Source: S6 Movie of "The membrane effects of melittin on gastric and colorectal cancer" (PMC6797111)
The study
The authors treat three human cancer cell lines (AGS gastric, COLO205 and HCT-15 colorectal) with melittin, a bee-venom peptide, and use several kinds of microscopy to examine the cells at short times after treatment.

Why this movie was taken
It is the HCT-15 member of a set of three confocal time-lapses, one per cell line. HCT-15 is a human colorectal adenocarcinoma line that grows in adherent clumps. Cells were grown overnight on poly-D-lysine-coated glass and stained with the membrane dye DiI (red, the only channel). They were imaged before and after adding 20 µg/mL melittin in PBS, over a 15-minute time course. Single panel, 302 frames, with no clock, label or scale bar in the frames shown. The frame interval, the frame at which melittin is added and whether the file spans the full 15 minutes are not stated. In the last frame the bottom part is dark below a sharp horizontal edge, possibly an incomplete scan.

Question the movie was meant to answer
Does the appearance of the DiI-stained HCT-15 cells differ before and after melittin is added, and if so how, when and where?

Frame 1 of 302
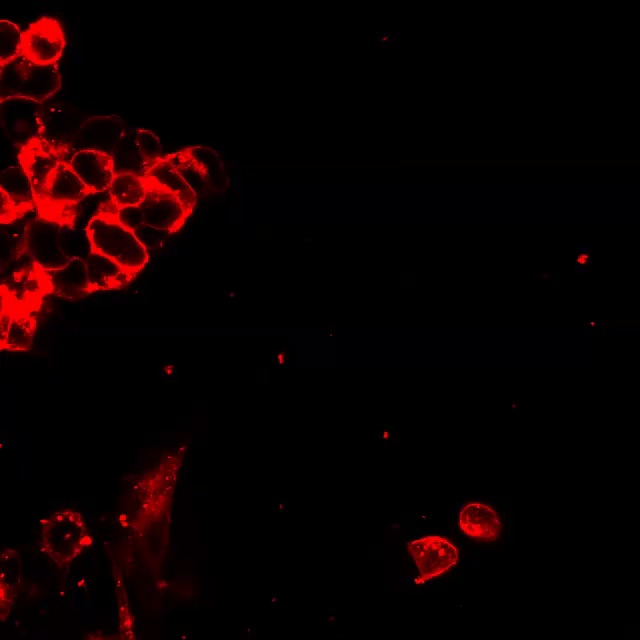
HCT-15 cells hold together here as an epithelial clump, each enclosed by a plasma membrane that keeps ion gradients and cytoplasm separate from the medium. DiI dissolves in the lipid bilayer and spreads laterally within it, so it reports where membrane is, though not directly whether that membrane is leaky. Melittin, a cationic amphipathic peptide, is known from other work to bind the outer leaflet, insert and open pores; enough pores let ions and water through, and cells can swell, bleb or lyse. The experiment asks whether that damage reshapes the labelled membrane within minutes.

The clump looks structurally intact, and this is presumably the untreated state, although the time of addition is not given. Many cells have smooth, continuous rims around dark interiors, pressed against their neighbours, with no obvious large blebs. Labelling is uneven: some cells are faintly outlined, while others carry dense, saturated signal, probably from unequal dye access, overlapping membranes, internalised dye or already damaged cells. Outside the clump, two compact cells, a rounded cell and an elongated, spread cell contain bright puncta, consistent with endocytosed DiI or dye aggregates. These pre-existing differences mean later blebs, internal staining or rim loss must be judged cell by cell.

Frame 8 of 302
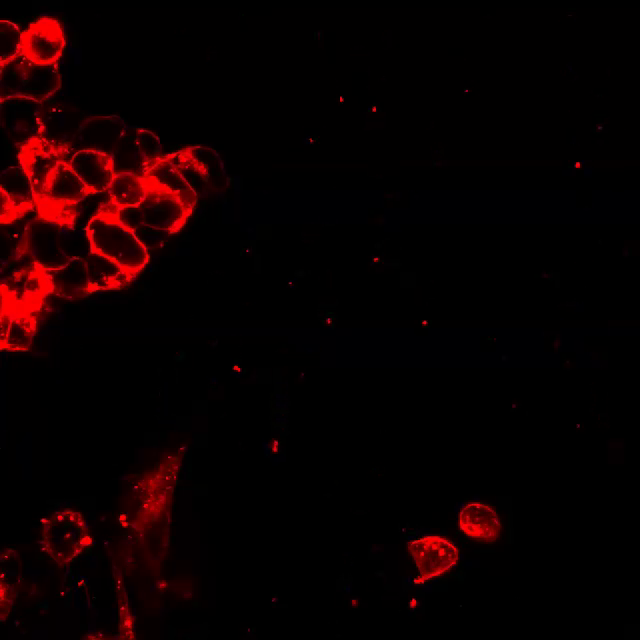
The HCT-15 cells hold their shape over this interval, with no sign yet of a membrane response. The rims in the clump stay continuous, their dark interiors do not fill with dye, the contacts between neighbours persist, and neither the clump nor the isolated cells swell or bleb. This gives a stable baseline if melittin has not been added. If it has, any pores have not yet altered membrane shape, and DiI would not reveal ion leakage by itself.

Only the particles in the medium move. Several travel roughly the same way, and one that can be followed below the clump slows almost to a stop, which suggests fluid drift rather than cell motility. They are probably dye aggregates or membrane debris, already present at the start, so they are not evidence of lysis. The puncta in the isolated cells keep their positions while loose particles drift past, supporting the view that they are internalised or firmly attached.

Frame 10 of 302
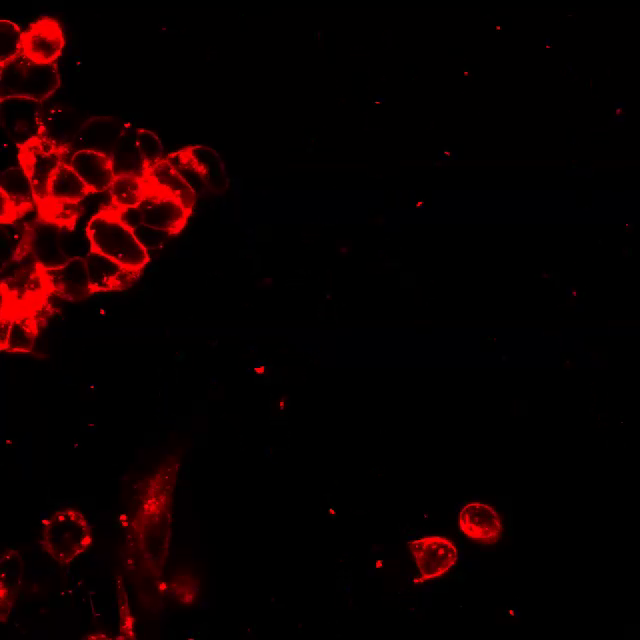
The HCT-15 preparation is jolted between frames 8 and 9, probably because the medium is disturbed, but the cells show no membrane response that could be assigned to melittin. Clump cells keep continuous rims, mostly dark interiors and contacts with their neighbours, and none visibly swells, blebs or empties.

Several isolated objects change in the same step. The elongated cell's puncta-rich tip fades, its dark oval, probably the nucleus, becomes clearer, and a blurred body brightens beside its base. The small spiky rounded cell loses sharpness in its central punctum and fringe, and two faint spots stuck to the glass vanish. Simultaneous changes in separate objects mean that the optical section has risen from the glass, not that dye has redistributed within cells. In the clump, the same shift thins the dense wedge at the lower margin and resolves a small membrane ring in the densely labelled upper part.

Particles that had nearly stopped are now widely displaced from frame to frame. Liquid addition could disturb flow and focus together, but nothing in the frames identifies the liquid as melittin.

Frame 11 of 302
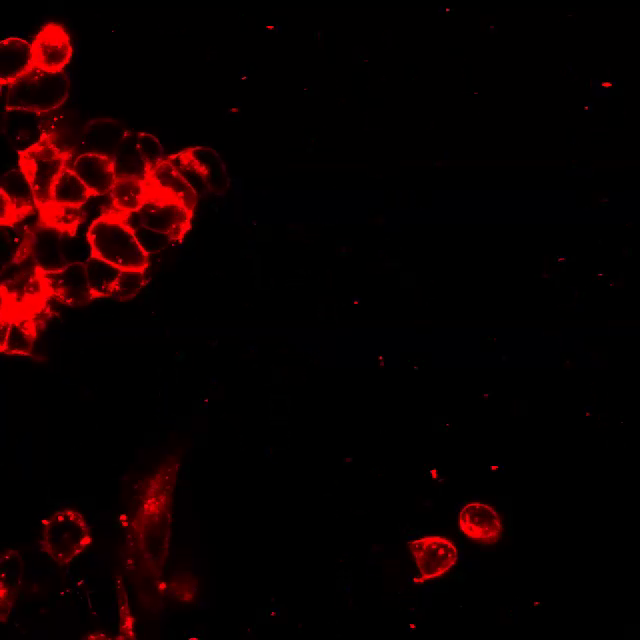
The HCT-15 clump is now deforming as a connected sheet, most likely pushed by moving medium. At its upper end, the densely labelled rounded cell and its neighbours shift together toward the main body, while the central cells move less and the isolated cells stay put on the glass. This rules out a stage shift, and movement over one frame interval in several joined cells is more like passive bending of a loosely attached part than crawling. Particles are again widely displaced, which supports flow and fits liquid addition without proving it.

Some outlines also change: the angular cell below the bright one becomes more oval, and at the lower margin a wedge of dense label gives way to a rounded, darker profile with a distinct rim. Early swelling is possible, but tilting of the clump would bring different parts of these cells into the optical section. Rims remain continuous and interiors dark, so nothing here shows lysis.

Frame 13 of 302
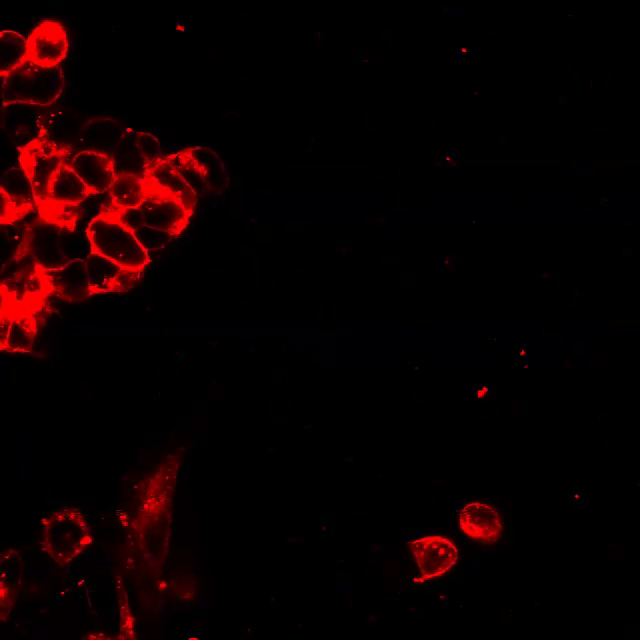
The loosely held upper end of the HCT-15 clump swings back away from the main body in two steps, partly reversing its earlier displacement. The densely labelled cell and its neighbours move together, central cells shift much less, and isolated cells stay anchored, so this is probably elastic recoil of a connected sheet as flow eases. Several particles between the clump and the two compact cells now take short, parallel steps instead of being replaced wholesale, which fits slowing flow.

At the lower margin, the rounded profile with a dark interior flattens and regains label. That reversal weakens the early-swelling reading in my last note and favours tilting through the optical section. The small membrane ring in the densely labelled upper part of the main body, blurred while the sheet was bent, comes back into view as it recoils. It had been there before the bend, so it is not a bleb formed in this interval; it is probably a vesicle or fold brought back into the section. Elsewhere rims remain continuous and interiors dark, so no melittin damage is evident.

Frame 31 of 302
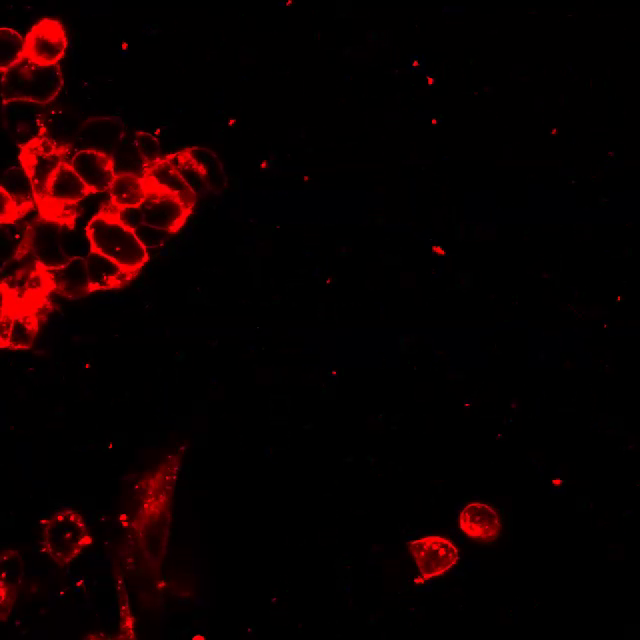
The HCT-15 clump settles into a nearly steady shape as flow in the medium dies down. Its loose upper end makes only a small further shift, and the oval cell beneath the densely labelled one regains some of its angular outline, which favours relaxation of a bent sheet over swelling. Two large particles that can be followed take long steps at first, then creep, as expected when a flow pulse decays. That fits an earlier liquid addition, but does not show whether it contained melittin.

Clump rims stay continuous around dark interiors, neighbours remain joined, and the small membrane ring persists without obvious growth, arguing against a rapidly expanding bleb. Puncta at the elongated cell's tip and some of the rounded cell's fringe become clearer while the blurred body dims, suggesting that focus moves partly back toward the glass. More particles now lie around the cells, probably carried in or settling into the optical section, since no cell is seen shedding them.

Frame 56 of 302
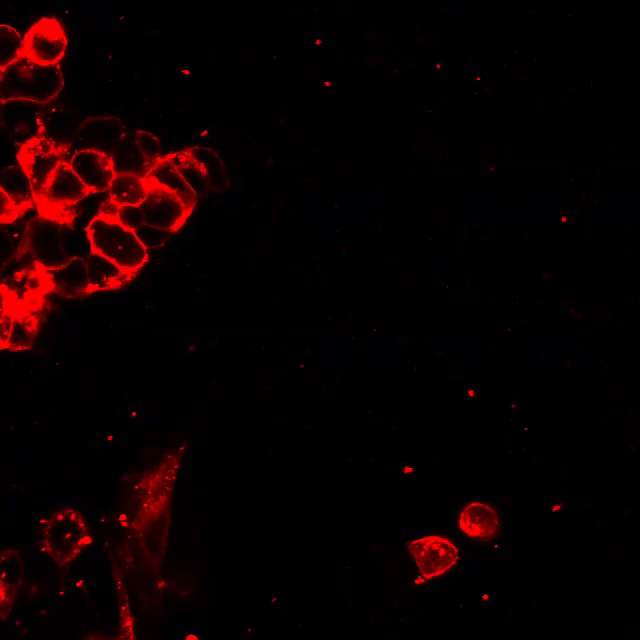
The HCT-15 cells stay structurally intact, with slow, local changes in how the clump's membranes appear. Neighbours stay joined, most DiI-labelled rims are continuous and no cell visibly lyses or sheds membrane. If melittin is already present, it has not caused gross membrane breakdown; small pores could still be leaking ions without changing DiI.

Near the clump's free tip, a dense patch between neighbouring cells gradually thins, leaving clearer boundaries and more dark interior, while the adjoining round cell shows its puncta more distinctly. Its oval neighbour occupies about 6% more of the section. The densely labelled cell at the upper end also shows a larger dark interior. These cells may be swelling slightly. However, spots stuck to the glass brighten and the round compact cell's profile shrinks by about 5%, both expected if the section is still sinking toward the glass. A change of section is therefore at least as likely as swelling or membrane loss.

Particles in the medium still drift. An irregular one beside the compact cells tumbles almost in place, fades and returns, probably moving in and out of the section. Weak flow therefore continues after the clump has largely relaxed.

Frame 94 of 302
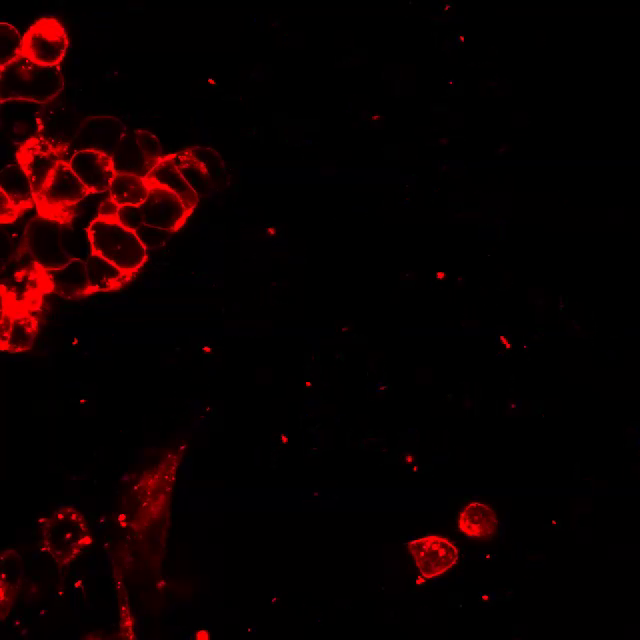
The HCT-15 cells hold together through this longer interval, so any melittin present has not caused membrane disruption that DiI can show. Rims stay continuous in most clump cells, interiors stay mostly dark and neighbours stay joined. This does not exclude pores, which could pass ions without moving labelled lipid.

Several clump cells do change slowly and together. The large polygonal cell becomes less elongated at nearly constant area. The dense patch between it and the small round cell resolves into a small rounded compartment whose profile enlarges by about 14%. The round cell flattens slightly, and the dark interior of the densely labelled upper cell opens further. Mild swelling or relaxing cortical tension could do this. So could a section sinking through dome-shaped cells: spots stuck to the glass brighten again, the elongated cell's dark oval, probably its nucleus, is lost from view, and the round compact cell's profile shrinks by about 6%. The little compartment could be a bleb, but the cap of a buried cell or a membrane fold entering the section is at least as likely.

Most particles in the medium are replaced between frames, while an elongated one above the compact cells becomes nearly stationary. Slow flow persists, but the clump no longer bends with it.

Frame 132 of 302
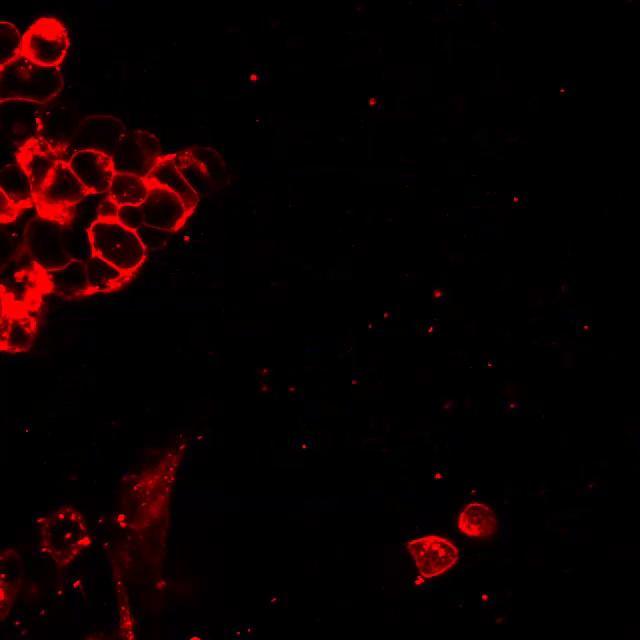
The HCT-15 clump keeps its contacts and continuous rims in most cells while the large polygonal cell goes on rounding up. Its long axis shortens by about 5% with no change in area, so this is a change of shape rather than a gain in size. It might reflect altered cortical tension or adhesion, or a tilted cell being cut at a different level. No cell blebs or lyses, and dark interiors mean only that labelled membrane is not redistributing inward; ions could still leak unseen.

Beside the small round cell, the newly outlined compartment above the polygonal cell gains about 6% in profile and a clearer rim. That slow growth leaves a bleb possible, but it does not push into free space as a typical bleb would. Spots stuck to the glass keep brightening and the round compact cell's profile keeps shrinking, so focus creep toward the glass still competes with a real cell response. The angular compact cell and the spread cells keep most of their puncta.

The elongated particle above the compact cells turns, creeps toward them and blurs out beside a fixed spot, so it was never settled on the glass. Other particles keep being replaced: slow flow persists without bending the clump.

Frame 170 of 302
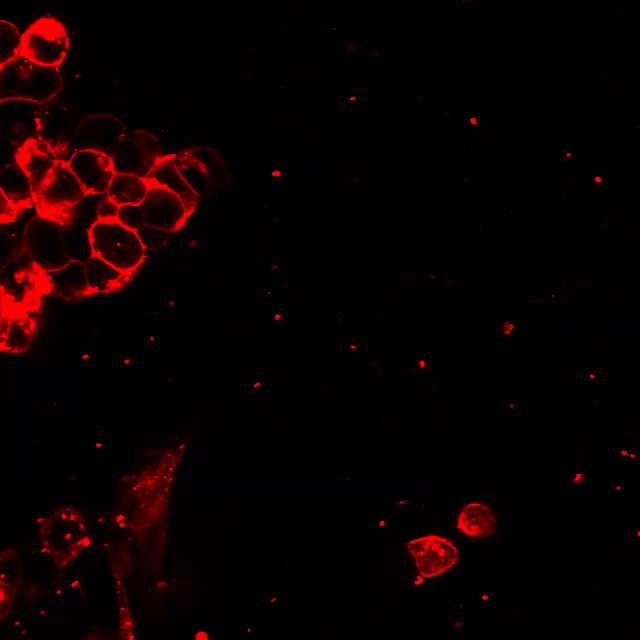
The HCT-15 clump continues its slow change of shape without any destructive membrane response. The large polygonal cell rounds further at constant area, and the small compartment above it enlarges only slightly, by about 3%. The lone punctum inside the polygonal cell remains a single point and its interior stays dark, so dye is not flooding internal membranes. Silent ion leak remains possible, as does a recording still before addition.

A small cell at the clump's upper margin, near the free tip, loses its sharp rim while faint label fills its outline. Rim loss from damage would look similar. Yet its neighbours keep their rims, and spots on the glass are no dimmer, so this is probably the cell's curved surface being cut face-on as the section shifts. The round compact cell's profile shrinks by a further 4%, while the angular one keeps its size.

In the medium, irregular clusters beyond the compact cells linger, shifting slightly and changing shape, probably because they tumble in weakening flow. They may be dye or membrane aggregates. No cell is seen releasing them, so their presence does not indicate lysis.

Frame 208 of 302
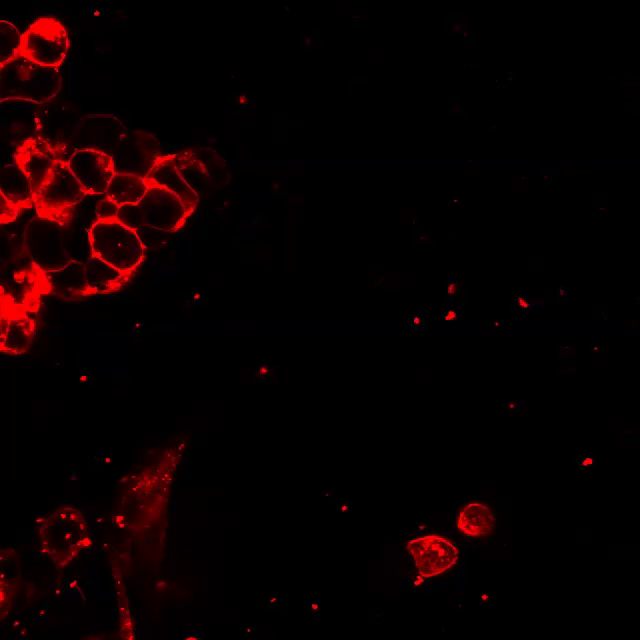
The HCT-15 cells show no blebbing into free space or lysis, but slow changes within the clump persist. The large polygonal cell becomes a little rounder. The small compartment above it gains about 9% in profile, while its round neighbour narrows between it and the cells above. These adjoining cells may be adjusting their shared borders, or may be cut at a slightly lower level. The compartments do not merge, and the punctum in the polygonal cell stays put. Stable borders do not show that the bilayer remains tight to ions.

The small cell at the upper margin has almost lost its distinct rim and appears as a faint, filled patch. Its outline remains, and dye does not spill outward, which favours a curved surface leaving focus over rupture. Spots on the glass brighten again, consistent with that. The compact and spread cells keep their general outlines and internal label.

Beyond the compact cells, two irregular clusters probably persist throughout, changing shape while drifting slowly away in a similar direction. This supports tumbling in weak flow. Smaller particles come and go, and no cell is seen shedding them. A fine thread beside the spiky rounded cell shifts slightly, consistent with a loosely anchored fibre swaying in that flow.

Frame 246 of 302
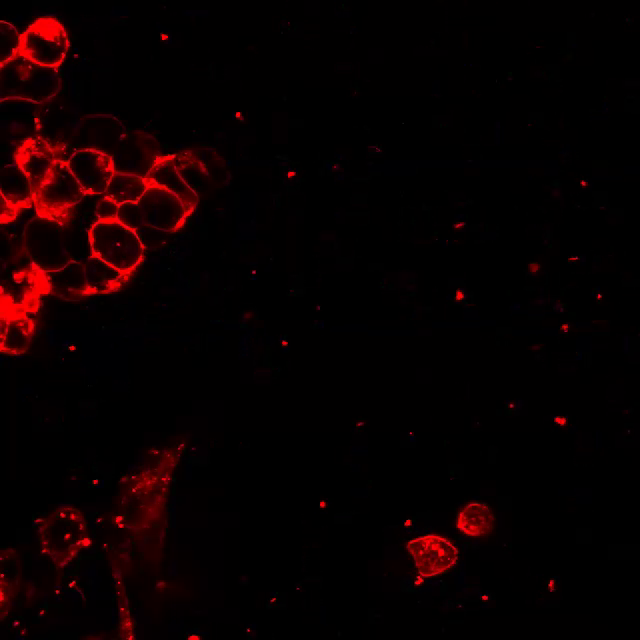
The HCT-15 clump's rounding is slowing, and still no cell blebs freely or lyses. The large polygonal cell barely changes its proportions now and keeps its single punctum in a dark interior, while the small compartment above it gains about 7% in profile. If the early flow pulse was the melittin addition, these cells have gone most of the recording without gross membrane rearrangement. They could be receiving sublethal pore numbers or repairing damage, but DiI cannot separate those possibilities from an untreated state.

Most clump rims stay continuous. The exception is still the small cell at the upper margin, whose rim is no longer distinct from the faint label within its outline. The dark interior of the densely labelled upper cell is larger again, and overall clump label continues to dim, from a changing section, bleaching or both. The compact and spread cells keep their internal label.

Beyond the compact cells, irregular clusters probably still linger, drifting and changing shape. The one farther from the clump becomes faint and blurred, and another, nearer the compact cells, dims, vanishes and seems to return. The stuck spot stays sharp meanwhile, so over these short spans the aggregates themselves are probably moving vertically through the section. No cell is seen shedding them.

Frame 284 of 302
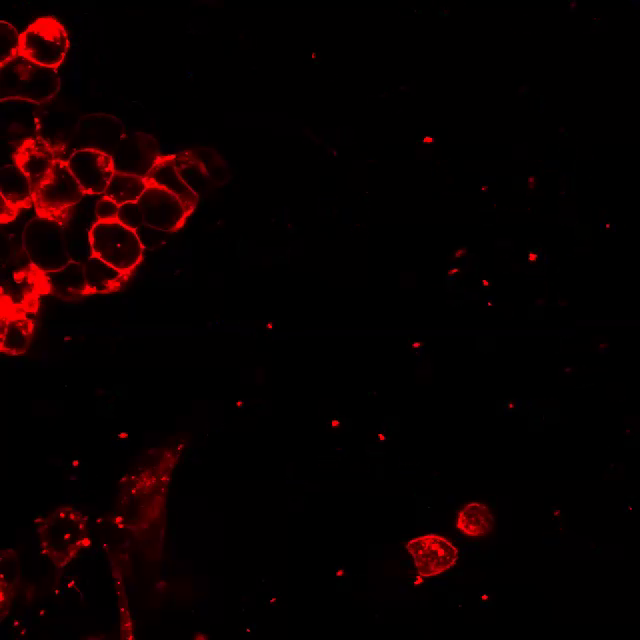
The HCT-15 cells show no late collapse that would mark a slow destructive effect of melittin. Neighbours remain joined, most DiI-labelled rims stay continuous, and the large polygonal cell keeps its single punctum in a dark interior. That cell rounds only slightly more, and the small compartment above it, now better outlined, gains about 4% in profile. Growth this slow and now fading is unlike a bleb inflating through a weak cortex, but does not exclude mild swelling. If melittin is present, these cells are avoiding gross lipid rearrangement; leak or repair would go unseen.

The cluster near the stuck spot lingers for most of the interval, then blurs and disappears within a few frames while the spot stays sharp, so it probably leaves the optical section vertically. The other cluster gives way to several smaller pieces. It may have broken up, but new arrivals could look the same, so my account of persistent, tumbling clusters is less secure. The particle clinging beneath the angular compact cell stays put, unlike those carried past in the medium.

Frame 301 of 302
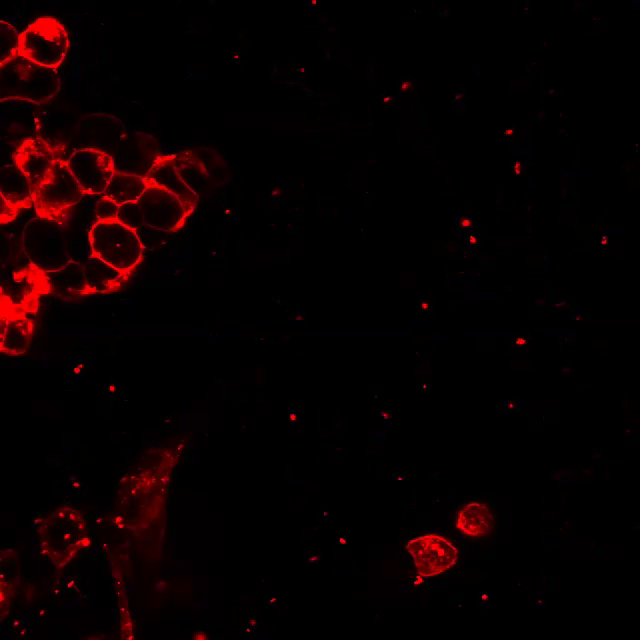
The HCT-15 cells reach the end of the recording with their shapes steady. The large polygonal cell no longer rounds measurably, the small compartment above it holds its size, neighbours stay joined and most DiI-labelled rims are continuous around dark interiors.

Steady does not mean unchanged. Over the slow phase since about frame 31, the polygonal cell shortened by about 15% at constant area, a rounded compartment emerged from dense label, the small upper-margin cell lost its distinct rim and the clump's total label fell by about 30%. Spots stuck to the glass became about twice as bright or more over the same period, so the section moved toward the glass and accounts for some of this, perhaps most. Mild swelling, altered tension or an effect of melittin on these membranes cannot be separated from it. Pores too small to disturb DiI could still leak ions.

In the medium, several aggregates can be followed as they creep in short steps, one toward the clump and another away from the compact cells. The pieces left where the other cluster was keep close together while rearranging, which restores some support for a loose, tumbling aggregate. No cell is seen shedding material.

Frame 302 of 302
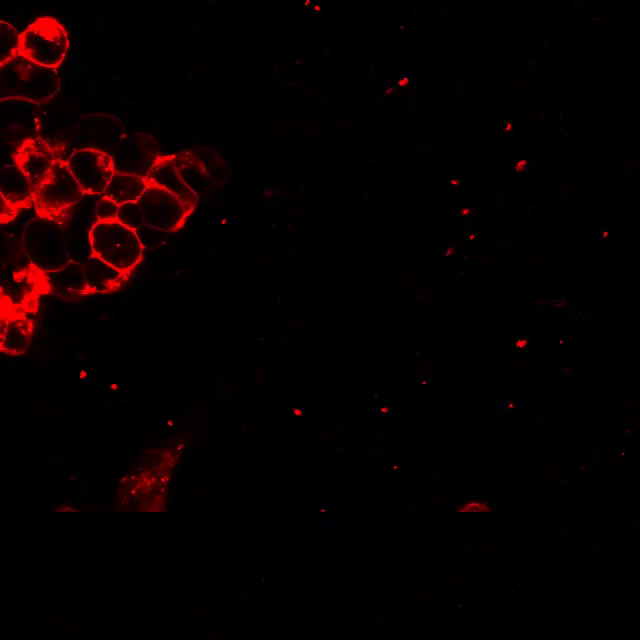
The HCT-15 cells in the scanned part of this last frame match the previous one: the clump keeps its shared borders, most DiI-labelled rims stay continuous, and the large polygonal cell still holds its single punctum beneath two small compartments of the same size. The scan stopped partway. It includes the upper part of the elongated cell and only the tops of the spiky rounded cell and the round compact cell, while the angular compact cell is not recorded at all. The last complete view of the isolated cells is therefore the one before.

Aggregates in the medium take short steps in differing directions, consistent with weak residual flow and tumbling, and none is seen leaving a cell.

The movie thus shows no lysis or free bleb. It does show slow rounding and redistribution of label in the clump, which coincide with a gradual shift of the section toward the glass and cannot be assigned to melittin. With the addition time unmarked, it cannot separate resistance, silent ion leak or repair from peptide that never reached these cells.

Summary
HCT-15 cells form an adherent clump whose plasma membranes take up DiI, a lipid-phase dye that reports membrane position but not ion leak. Melittin is known from other work to insert into bilayers and form pores. At frame 1 most clump cells have continuous rims and dark interiors. Between frames 8 and 9 the preparation is jolted: particles that had nearly stopped move again, and the optical section lifts from the glass. At frame 11 the clump's loose upper end bends, then recoils while isolated cells stay anchored. Flow and focus largely recover by about frame 31. No cell is seen to lyse, and no clear bleb forms.

From then on changes are slow. By the end the large polygonal cell is about 15% shorter and rounder at constant area. A rounded compartment has emerged where dense label lay, and the densely labelled upper cell has a larger dark interior. A small upper-margin cell has lost its distinct rim. The clump's label falls by about 30%, whereas spots stuck to the glass brighten twofold or more, so the section sinks toward the glass throughout. These changes level off by frames 284–301. Times can be given only as frame numbers.

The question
The movie answers this partly. The DiI-stained cells show no abrupt or destructive change: frames 1, 94, 246 and 301 all show continuous rims in most clump cells, joined neighbours and no lysis. Liquid was probably added around frames 8–11. The paper's COLO205 confocal movie has a similar jolt at frame 9, when several cells disappear from the field, which supports this but does not identify the liquid. Slow rounding and redistribution of label follow, yet focus drift runs alongside and may explain much of them. In the AGS confocal movie one cell grows unmistakable ring-shaped blebs late, so such blebs can be seen with this method; none appears here. No vehicle control is shown, so neither the jolt nor the slow changes can be assigned to melittin. Pore formation without gross membrane rearrangement remains possible.

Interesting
1. The large polygonal cell slowly rounds without gaining area, while several neighbours show larger profiles. This could mean altered cortical tension, weakened adhesion or mild swelling, including an effect of PBS, or a lower cut through tilted cells. I am confident of the shape change in the section, but not its cause. Test with z-stacks and volume measurements in melittin and vehicle.

2. A dense patch between clump cells becomes a small rounded compartment whose profile grows by about half between frames 56 and 301. It could be a confined bleb, a cell cap or a membrane fold; my confidence in any one is low. In the paper's bright-field HCT-15 movie a few cells do form blebs, so a bleb is not implausible. Cytoplasmic and nuclear markers with 3D imaging would separate them.

3. The round compact cell's profile shrinks by about a quarter from frame 31, while its angular neighbour keeps its area. A section dropping below the round cell's equator explains this more simply than retraction (moderate confidence). Locked focus would test it, and a dye-exclusion probe would show whether these cells leak.

